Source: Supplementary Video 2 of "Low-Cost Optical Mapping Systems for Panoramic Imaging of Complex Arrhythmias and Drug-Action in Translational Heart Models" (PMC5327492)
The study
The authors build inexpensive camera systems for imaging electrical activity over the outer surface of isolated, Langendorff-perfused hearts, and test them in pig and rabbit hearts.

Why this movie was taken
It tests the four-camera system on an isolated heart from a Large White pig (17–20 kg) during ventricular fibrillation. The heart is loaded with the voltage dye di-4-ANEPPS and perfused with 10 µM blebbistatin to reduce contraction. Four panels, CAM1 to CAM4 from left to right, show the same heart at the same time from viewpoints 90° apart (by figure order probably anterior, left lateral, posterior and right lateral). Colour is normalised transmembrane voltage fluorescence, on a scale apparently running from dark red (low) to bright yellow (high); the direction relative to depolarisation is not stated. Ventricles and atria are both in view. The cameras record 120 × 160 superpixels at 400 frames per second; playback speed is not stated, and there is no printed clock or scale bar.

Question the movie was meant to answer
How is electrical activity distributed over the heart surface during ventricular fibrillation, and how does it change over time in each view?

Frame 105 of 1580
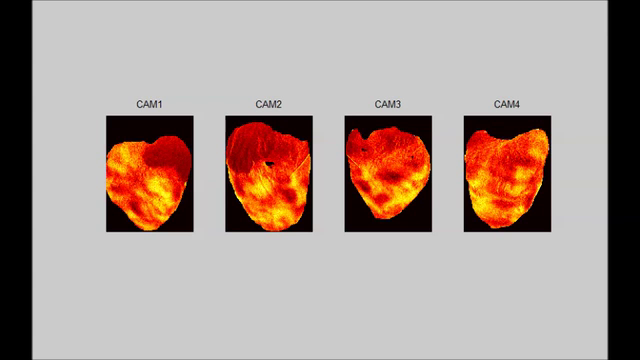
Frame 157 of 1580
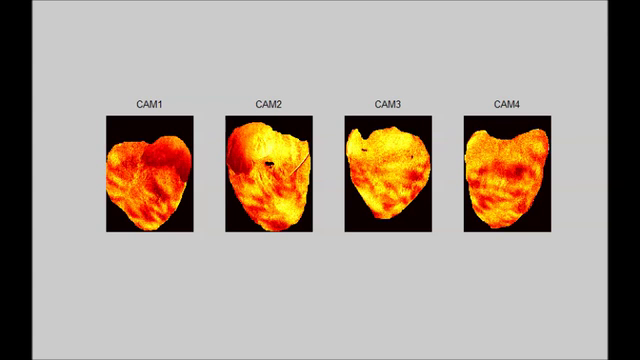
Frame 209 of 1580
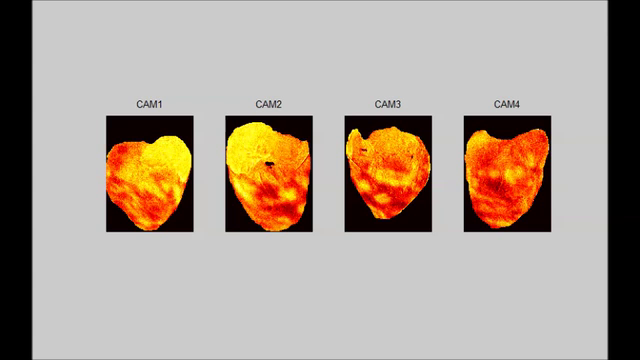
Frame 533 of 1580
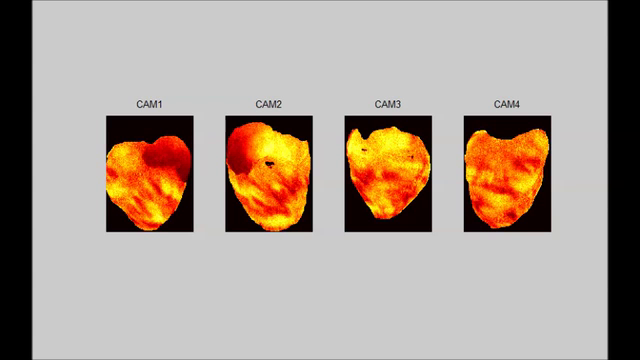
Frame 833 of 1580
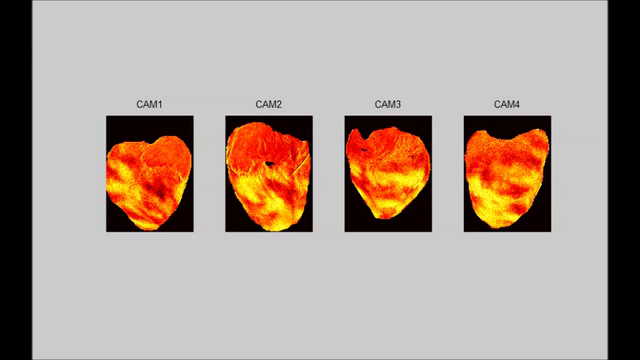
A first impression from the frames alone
The visible right-sided circuit is probably too slow to drive the faster left lateral muscle. Seen, from earlier measurements: muscle below the appendage re-excites every 60-69 frames (about 75-86 ms), while the apparent circuit on the probable right ventricular wall returns every 76 frames (95 ms). Known: a region activating faster cannot be paced one-to-one by a slower source. Inference: the circuit that is easiest to see may be a follower, fed through intermittent block from faster muscle elsewhere, or a separate local source. The two measurements only partly overlap in time, so this is not settled.

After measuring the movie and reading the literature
Fibrillating left heart wall outpaces right-sided circuits
In this one fibrillating pig heart, a patch at the base of the left ventricle re-excites every ~77 ms, faster than all 23 long-lived rotation sites counted on the right side (81-99 ms), so those cannot pace it beat for beat; what drives what remains untested.

The first reader saw muscle below the left atrial appendage re-excite faster than an apparent circuit on the right ventricle, and suspected that the visible circuit is not the driver. Nothing here can prove a driver: there is no depth recording or intervention. I therefore measured both regions in the same frames and counted fronts crossing between them.

The clock is sound: the 400 ms pacing of Video 1 spans about 320 movie frames, so one frame is 1.25 ms. Fig. 2 fixes the anatomy.

Over 1.975 s the basal lateral left ventricle fires 26 times, every 76-77 ms; nine right-sided sites fire 19-23 times, every 86-107 ms. Three cameras see the same fast patch. Left exceeds right in 10 of 10 windows, and pixels picked as fastest in one half remain so in the other. In frames 571-801 the order holds (12.2 against 10.4-10.7 Hz), but with three or four cycles single sites overlap, so that window alone would not settle it. Of 40 long-lived rotation sites, 36 are slower than the patch in the same frames, including 23 of 23 on the right (81-99 ms). The margin is 16-30% in CAM4 but only 5-10% at four CAM1 sites near the border.

The atria are excluded by their 262-282 ms interval and a 472 ms pause through which the patch continues. Pacing gives 400 ms at all six sites. A second pig fibrillation movie has the same sign, with few cycles.

So these right-sided sites cannot pace the patch one to one. Whether they follow it is less clear. Anteriorly, between 1 of 25 and 9 of 26 left fronts reach the right end unbroken, depending on the row; 17 of 18 crossings run left-first, but two of four rows do not beat the shuffled control. Posteriorly, 6 crossings run left-first and 6 right-first, and within frames 271-801 four of six are right-first. Pacing fronts cross almost without loss, so the test works. The boundary thus conducts intermittently, with no consistent direction posteriorly. Independent reentry, a brief mid-left-ventricular rotation that matches the patch (4 of 40 sites), or a deep source remain open.

The passages and figures examined report no rates or comparison. Left-faster fibrillation was reported in dogs; a group sharing authors later found right faster than left in pigs. The contrast is worth noting, but it rests on two short clips. This is a clear measurement of a known kind of phenomenon.

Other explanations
1. Independent local reentry with different refractory periods, weakly coupled, no hierarchy. For: few unbroken crossings, both directions posteriorly; singularities occur at every rate, 0.0013-0.0031 per px per s. Against: anterior crossings are one-sided, 17 of 18, and exceed the null in two rows. About 0.4.
2. Mid-LV rotation below the patch drives it. For: 4 of 40 long singularities, all LV, match the patch (0.99-1.00). Against: they last about 310-470 ms only, while the patch is fast throughout; the longest mid-LV one cycles at 85 ms. About 0.3 as a partial source (compatible with the main reading).
3. Hidden intramural, endocardial, Purkinje or papillary source. Not testable on an epicardial movie; about 0.3 (also compatible).
4. Atrial cross-talk or drive. Against: atrial intervals 262-282 ms with one pause of 472 ms, through which the patch continues. Under 0.03.
5. Timing, display or double counting. Against: Video 1, 6 of 6 sites at 400 ms; spectral peak, phase count and crossing count agree. Under 0.03 for the sign.
6. The right-sided 'circuits' are phase defects along block lines, not true rotors. Plausible: ring tests often fail at larger radius (x459,y77: 10.3 turns at radius 4, 6.3 at radius 8). The local rate comparison stands; the word 'circuit' does not necessarily.

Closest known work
NEAREST: PMC13307562 (opened), sharing authors with and citing the source; pig VF in vivo and panoramic optical mapping. Same: interventricular activation-rate gradients. Differs: RV FASTER than LV, growing in long ischaemic VF; it did not relate rates to reentrant patterns and says earlier authors disagreed on gradient direction. Its RV-over-LV finding also held for early in vivo VF, so perfusion alone may not explain the opposite sign here.
PMC5390480 (opened): dog endocardium, LV faster than RV in the first 20 s of VF in healthy hearts; cites swine work with posterior LV faster than anterior. Differs: apex faster than base; here the lateral base is fastest.
PMC3888386 (opened): myopathic human hearts, VF cycle LV 239 ms, RV 384 ms, not significant.
Older swine VF mapping papers were seen only as references and not opened.
LEFT AS NEW: the location of one fast basal-lateral LV patch in one heart, compared in the same frames with right-sided rotation sites. LV-faster VF as such is known.

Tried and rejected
Dominant frequency in 571-801 alone: 0.29 s, too short, noisy. Singularity density as a source locator: no simple relation to rate. Earliest site per cycle: invalid through phase wrapping. Wave direction as proof of outflow: apexward in 67% of frames in the basal strip, with reversed or mixed blocks; 89% just below. Front-crossing as proof that LV feeds RV: anterior for, posterior mixed and, in 271-801, mostly RV-first. Fixed block ratio such as 5:4: only average ratios 1.05-1.30, no beat-by-beat sequence. My first statement that right-sided sites cycle at 94-99 ms was selective; the full right-sided range is 81-99 ms. First Video 6 run ran out of memory, repeated on a crop.

